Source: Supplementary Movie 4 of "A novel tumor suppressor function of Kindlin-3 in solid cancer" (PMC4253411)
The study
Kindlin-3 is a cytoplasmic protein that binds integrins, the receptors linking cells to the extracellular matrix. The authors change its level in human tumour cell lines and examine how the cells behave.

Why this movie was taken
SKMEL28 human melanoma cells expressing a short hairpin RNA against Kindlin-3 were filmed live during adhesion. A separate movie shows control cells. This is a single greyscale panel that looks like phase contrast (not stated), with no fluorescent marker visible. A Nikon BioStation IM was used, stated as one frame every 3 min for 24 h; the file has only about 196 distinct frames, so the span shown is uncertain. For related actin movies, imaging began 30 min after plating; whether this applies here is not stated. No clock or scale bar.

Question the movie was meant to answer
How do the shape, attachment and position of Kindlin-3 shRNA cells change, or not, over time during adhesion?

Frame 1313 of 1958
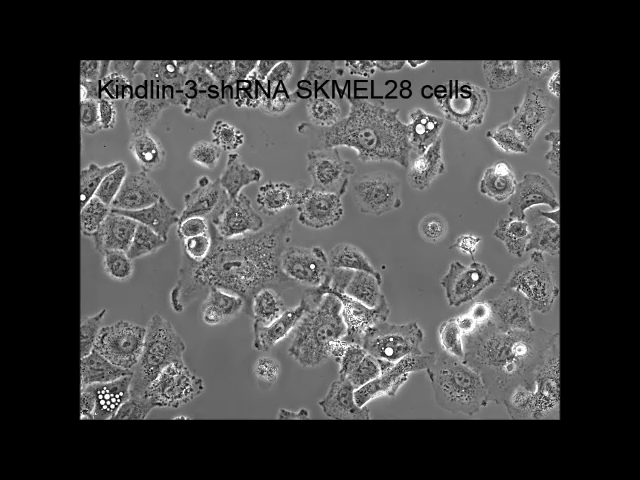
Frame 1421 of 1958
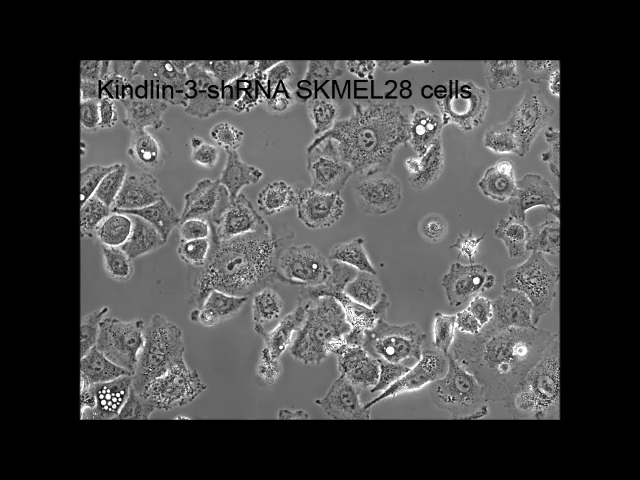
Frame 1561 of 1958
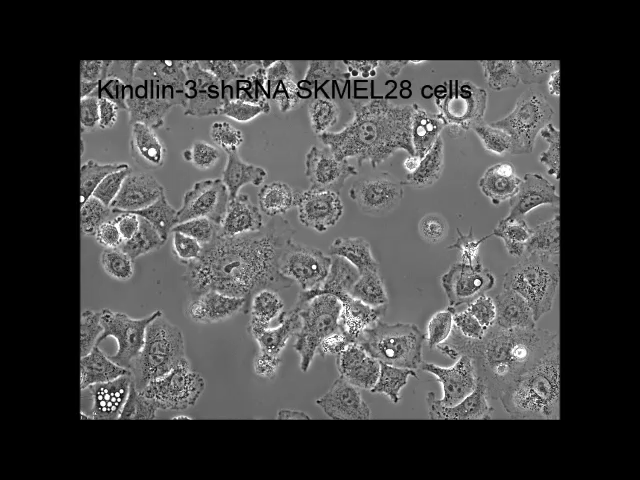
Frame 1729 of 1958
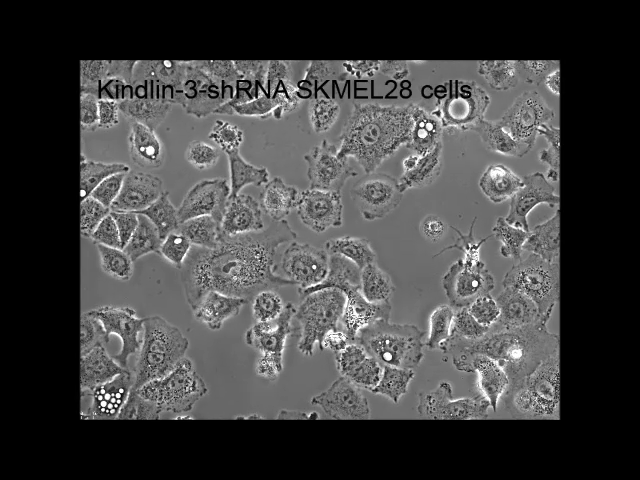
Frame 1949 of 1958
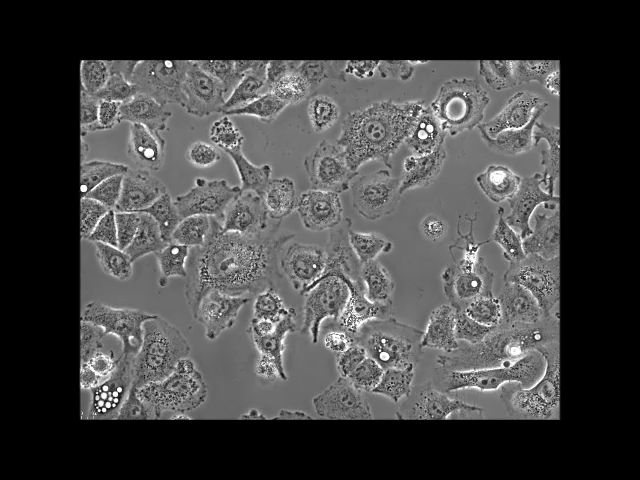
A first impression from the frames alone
A collapsed, apparently dying cell later grows long free spikes that finally bend and branch. Seen: this cell settles, blebs, spreads briefly, then collapses to a granular bright body by about frame 780 and stays compact for hours. From about 1281 thin spikes appear, lengthen over bare substrate by 1448-1729, and by 1949 are bent and forked. No spread margin had recently occupied that ground, so retraction fibres do not explain them. Known: detached tumour cells can extend microtubule-based microtentacles, and apoptotic leukocytes can make string-like protrusions. Inference: this is either a living cell whose protrusion works but whose adhesion fails, or a late, slow protrusive programme in a dying tumour cell. The delay of hours between collapse and spike growth is the unusual part.

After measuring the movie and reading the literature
A shrunken, dying-looking cell later grows long spikes
One melanoma cell (1 of 1 followed through such a collapse) blebs violently, shrinks to a bright granular lump, sits still for hours, and then grows several thin spikes that reach over bare ground, attach to two neighbours or swing and crumple; spikes on dying cells are already described, and whether this cell was dead was not tested.

This rests on one cell in one movie, and the test that matters most, a death marker, cannot be run on unlabelled film.

The cell lands on open ground among Kindlin-3-knockdown melanoma cells and spreads poorly. At frame 661 it throws out one enormous bleb, then a ring of smaller ones, and by 761-781 it has shrunk to a bright granular lump. For the next 38 or more distinct images its size and position barely change. That is what apoptosis looks like in phase contrast, but death is inferred.

Then spikes appear. A stub shows at right at 1161-1181, and thin spikes project left and down by 1261. By 1421-1505 about five point up and sideways. The tallest tip climbs from y=232 to 209 between d140 and d184. Outer tips lie beyond ground the cell or its halo had covered, so they are not just fibres left by a retreating edge. Drift is negligible.

Several findings cut against the first reading. The spikes are not all free: one meets the star-shaped cell at about 1261 and another the island cell at about 1561. The lump then moves about 15 px towards the star cell, stretching the spike bases into webbed tethers. The tallest spike emerges just as that movement begins, so part of its length is stretching. Automatic length tracing did not give steady growth and missed visible spikes. Finally, the 'branching' is doubtful: loose tips swing, cross and kink, and the fork follows such a fold; the left tip overlies a fixed debris speck.

The best reading is a late apoptotic cell making spikes of a known kind. The nearest paper I opened describes microtubule spikes on attached apoptotic tumour cells. Dying monocytes extend long protrusions as blebbing ends, and dying HeLa cells show echinoid spikes. What is left is the long quiet interval, about 2 h at the stated 3 min or 5-6 h if the images span 24 h, and the attachment followed by displacement. A living, poorly attached cell remains a serious rival.

The source paper's live-imaging figure (Figure 4) and supplements show or mention filopodia only in living migrating cells. The control becomes nearly confluent, so nothing can be said about Kindlin-3. Two other isolated bodies made no spikes, but neither had been seen to collapse the same way. A count with caspase, tubulin and actin reporters would settle it.

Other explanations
1. Living, badly adherent cell or fragment extending filopodia or microtentacles: about 22%. For: sustained extension, swinging. Against: violent blebbing, then condensation without re-spreading. Not excluded.

2. Tethers or retraction fibres drawn out as the body is pulled towards the star cell: about 13% as the whole story, likely true of inner segments and webs. For: the body moves about 15 px, base nodes stay behind, and top-spike emergence overlaps that movement. Against: left, right and lower spikes come first, and outer tips advance away from the body into unoccupied ground.

3. Fibres put out by neighbours: about 3%. Possible for the lower link; not for the free upper tips, which start at the body.

4. Debris, microbial filaments or imaging artefact: about 2%. Against: base-anchored growth over successive frames, negligible drift. A filamentous microbe is not formally excluded.

A Kindlin-3 effect cannot be judged from one cell without a matched control.

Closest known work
Nearest: PMC5713361 (passages opened), a review: early-caspase, irregular-shaped apoptosis, without detachment, 'frequently shows apoptotic membrane protrusions or microtubule spikes'; the round and irregular types were seen with genotoxic drugs in H460, HeLa, MCF7 and LLCPK-1a. Same: attached dying tumour cells with spikes. Differs: drug-induced, tubulin identified, no long-delayed growth in the passages read. It cites Moss et al. 2006, not opened.

PMC4490561 (passages opened): apoptotic monocytes send out multiple thin protrusions as blebbing begins to cease, up to eight cell lengths, also in spontaneous apoptosis. Differs: beaded, rapid and simultaneous; the beaded form was absent in the neuronal and epithelial lines tested.

PMC12384366 (passages opened): label-free doxorubicin-treated HeLa; echinoid spikes from 80 min evolve into blebs by 180 min. Differs: reversed order, surface spikes.

PMC2363987 (passages opened): blebbing, then cessation and drastic shrinkage; no spikes in the passages read.

PMC2757728 (abstract only): microtubule protrusions after actin disruption in living cells.

Left as possibly new: only the long quiet interval before slow growth, and attachment to a neighbour followed by displacement, in one unlabelled cell.

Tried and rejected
Drift, duplicate frames and splicing as causes: rejected. Pure retraction fibres: rejected for the outer tips only; inner segments probably are stretched. Automatic ridge tracing: failed on thin spikes and gave a non-monotonic length, so not used for growth. Tip position against a pre-spike background: usable d140-d184 only. Terminal branching: not upheld. Nearby granular bodies without spikes: noted, but not matched, as they did not show the same collapse. Control movie as a negative: unfair. The burned-in scale is unreadable, so lengths stay in pixels.

